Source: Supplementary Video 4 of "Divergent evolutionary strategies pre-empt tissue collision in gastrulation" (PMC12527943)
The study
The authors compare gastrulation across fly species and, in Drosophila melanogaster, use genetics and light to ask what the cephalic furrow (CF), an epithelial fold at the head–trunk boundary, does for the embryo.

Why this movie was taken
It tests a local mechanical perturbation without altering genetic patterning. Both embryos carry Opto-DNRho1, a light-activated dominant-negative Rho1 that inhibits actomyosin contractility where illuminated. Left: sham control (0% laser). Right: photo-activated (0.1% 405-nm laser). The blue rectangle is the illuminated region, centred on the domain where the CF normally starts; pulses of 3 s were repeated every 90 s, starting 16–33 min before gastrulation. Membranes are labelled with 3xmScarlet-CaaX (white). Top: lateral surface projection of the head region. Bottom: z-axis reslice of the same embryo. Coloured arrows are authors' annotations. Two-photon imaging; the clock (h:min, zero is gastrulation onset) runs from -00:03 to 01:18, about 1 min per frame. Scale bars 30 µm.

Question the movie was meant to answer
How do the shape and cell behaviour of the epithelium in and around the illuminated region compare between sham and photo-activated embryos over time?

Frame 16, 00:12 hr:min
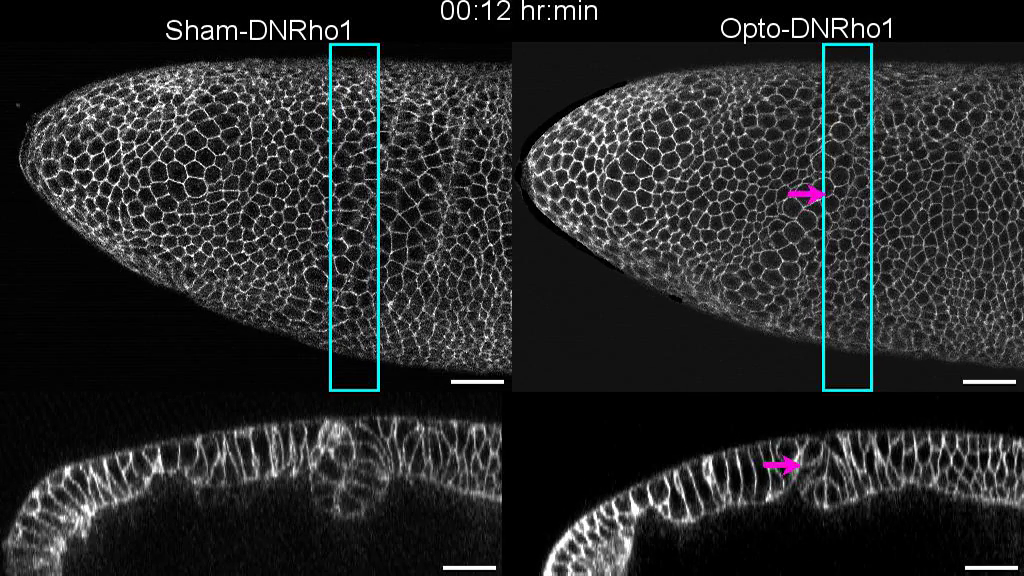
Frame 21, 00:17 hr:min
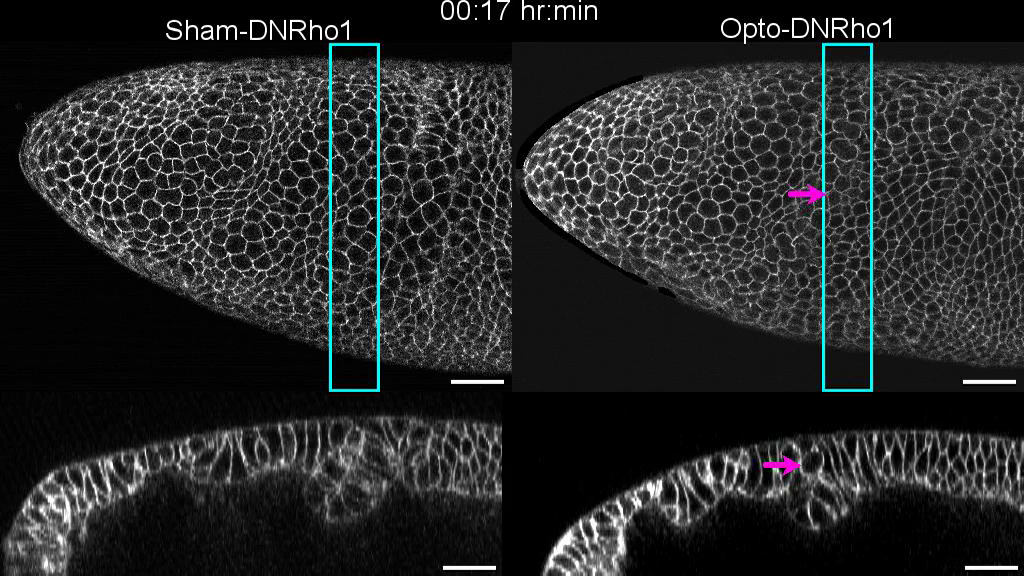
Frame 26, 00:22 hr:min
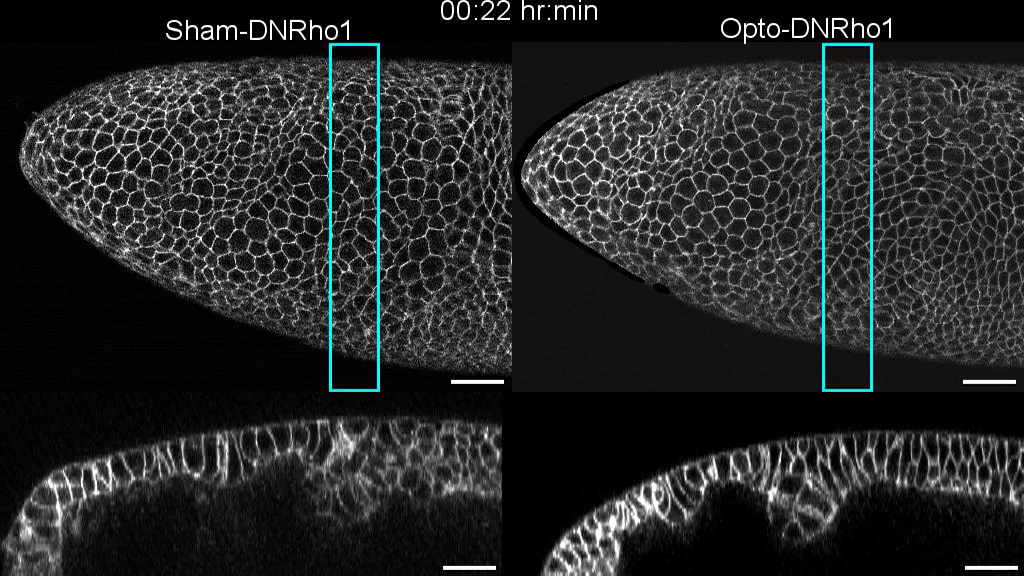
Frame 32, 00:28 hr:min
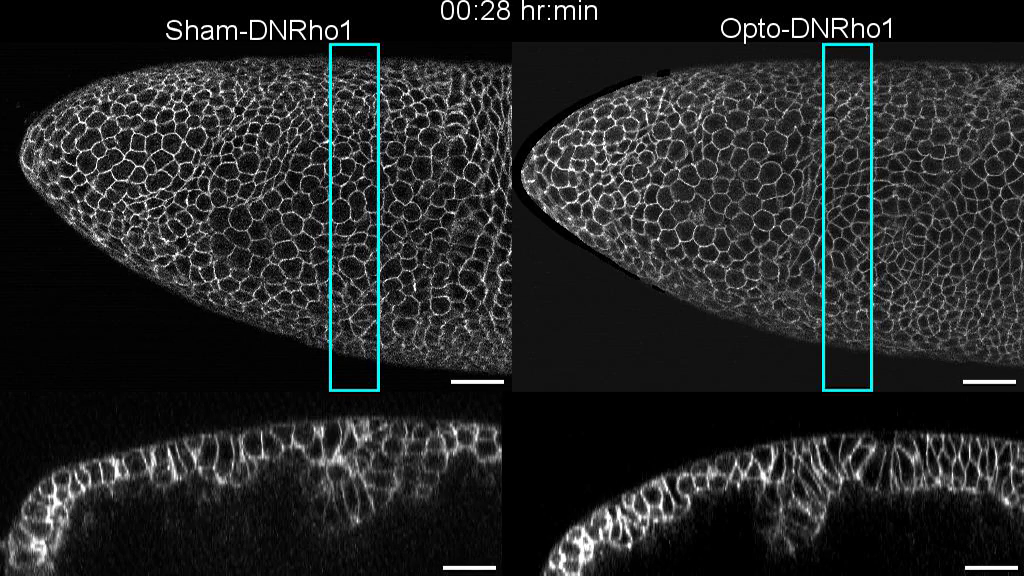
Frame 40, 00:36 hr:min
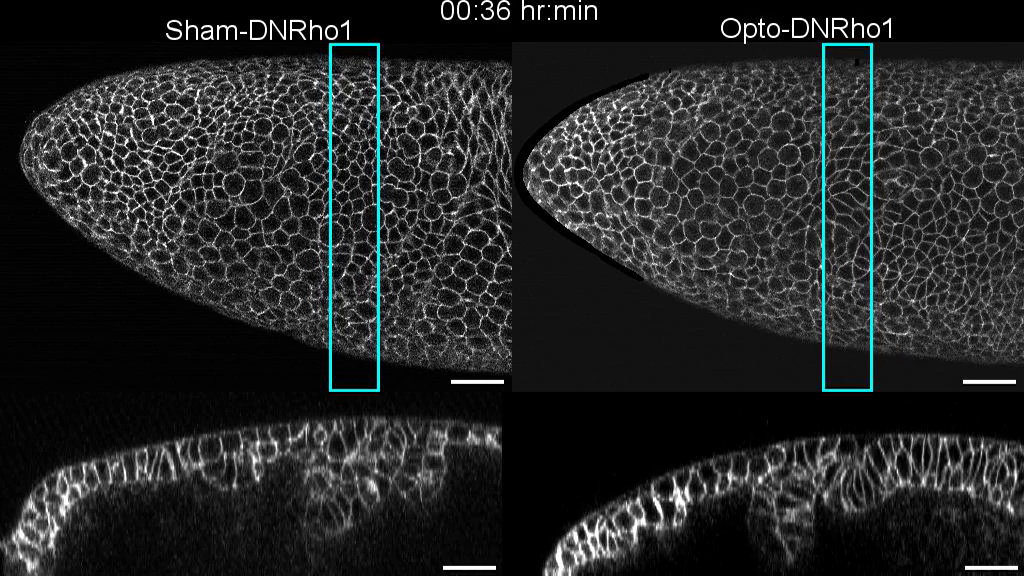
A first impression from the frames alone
The inhibited band does not fold at its centre; the sheet folds first at the band's anterior edge and then at its trunk edge. Frames show a basal notch and lobe at the anterior edge from frame 12 (00:08). A second fan of cells with a brief outer notch appears just behind the band from about frame 30 (00:26) and shifts into the band. Inference: a boundary between cells with inhibited and intact contractility may set where a compressed sheet buckles. Alternatively, competent cells just outside the light may fold actively. Either way, the perturbation could help position the folds it is meant to reveal.

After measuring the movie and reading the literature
Folds slant across the light band, beside dividing cells
In the one fly embryo where light blocked the normal head fold, the sheet buckled along a slanting line that crosses the upright light band beside rounding cells, and a second dip began further back, so the light edges do not appear to set where it folds.

First, the limits. The decisive experiment, moving the light band, is not in these movies. There is one photo-activated embryo, no myosin label, and no second lit embryo in which fold position could be measured.

In that embryo the cephalic furrow fails and the head-trunk sheet later buckles. The first reader saw a fold at each edge of the band and suggested that a step in contractility places them. Both folds are real; the edge reading does not hold.

The lower panel is a diagonal cut. Matching membrane patterns between the two views recovers the line and moves the band 8-10 um forward of where the eye places it. On this corrected section a basal notch lies 3-7 um ahead of the anterior edge, under a rounded cell, in frames 9-16. The lobe beside it first rises near mid-band at frames 15-16, then shifts to the anterior edge by frame 25. One section alone would leave edge and mitotic border confounded.

The whole surface separates them better. The line where tissue converges is slanted: near the posterior edge dorsally, mid-band laterally, ahead of the anterior edge ventrally. Its slope is -0.24 (95% -0.42 to -0.20), whereas the edges are vertical; 13 of 16 rows lie inside the band and 3 ahead of it. The slant has the same sense as the MD2 outline in Extended Data Fig. 5a. It is shallower than MD2 by eye, and the sham furrow leans a little too (-0.11). The source paper links buckle onset to MD2 rounding, and the companion paper says cells beside dividing ones fold first.

The second dip becomes measurable at frame 29, 22 um behind the posterior edge, and travels forward through that edge before vanishing by frame 43. Its tissue traces back to 26-37 um behind the band, so it had probably not been lit when the dip began.

Unlit embryos also make extra folds: clear by eye in 2 of 4 unlit movies, uncertain in one and absent in one. The sham embryo has only a weak posterior dip. The companion paper counts 2.2 folds per side in btd mutants and posterior ectopic folds in many wild types.

What is seen is position, slant and timing. That mitotic rounding and trunk flow cause them is inference from the two papers. A softer lit band could still help attract the buckle, since most of the line lies inside it and it covers the normal furrow site. Otherwise this is a further case of known ectopic folding, with the edge alignment partly a product of the diagonal view.

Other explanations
1. A light edge sets the first fold (about 5%). For: notch 3-7 um from the corrected edge on the reslice. Against: along the whole surface the fold is not parallel to an edge and crosses from near the posterior edge to ahead of the anterior one.
2. A light edge sets the second fold (about 3%). For: it crosses the posterior edge at frames 40-41. Against: began 22 um behind and moved smoothly through. Mechanical influence at a distance is not excluded.
3. The lit band as a whole is softer and attracts the buckle (about 10%, may act together with MD2). For: 13 of 16 rows of peak convergence lie within it and the lobe starts mid-band. Against: the band was placed on the normal furrow site, where unlit mutants also buckle, so location alone cannot tell.
4. Competent cells outside the light fold actively (about 4%). Not tested by myosin here. Against: the first lobe bulges within the band.
5. Projection artefact: explains part of the stated positions, not the folds. Drift or focus: unlikely, the dip is local after removing the smooth contour.

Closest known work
Nearest: PMC12527948 (companion; opened at selected passages). Same: btd mutants have 2.2 ectopic folds per side (anterior 50%, middle 100%, posterior 75% of folding embryos); 28 of 36 wild types have one, 71.4% of them posterior; folds form between or adjacent to mitotic domains. Differs: no optical band in the passages read. Left as new: only that a second, trunk-side dip also occurs in an optogenetically treated embryo, and that the first fold slants across the band (n=1).
PMC12527943 (source; opened at selected passages): first fold and MD2 timing the same.
PMC8896829 (opened at selected passages): Opto-Rho1DN inhibition confined to the stimulated region in ventral furrow cells; no flanking folds in the passages read.

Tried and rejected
Naive vertical projection of the band: rejected, the reslice is oblique. Raw thickness maximum in frames 8-12: follows pre-existing curvature. Basal contour after about frame 40: unreliable, deep trunk signal enters. Notch finder after frame 18: hits its search limit, not used. Sham posterior dip: I first called it comparable; measured, it is weak (up to 6.4 px at frames 30-32, otherwise 1-3.4 px, against 0.6-1.5 px in frames 2-11; 37-40 um behind the edge), so it is not used as strong support. Ventral photo-activation movie: cannot show fold depth position.

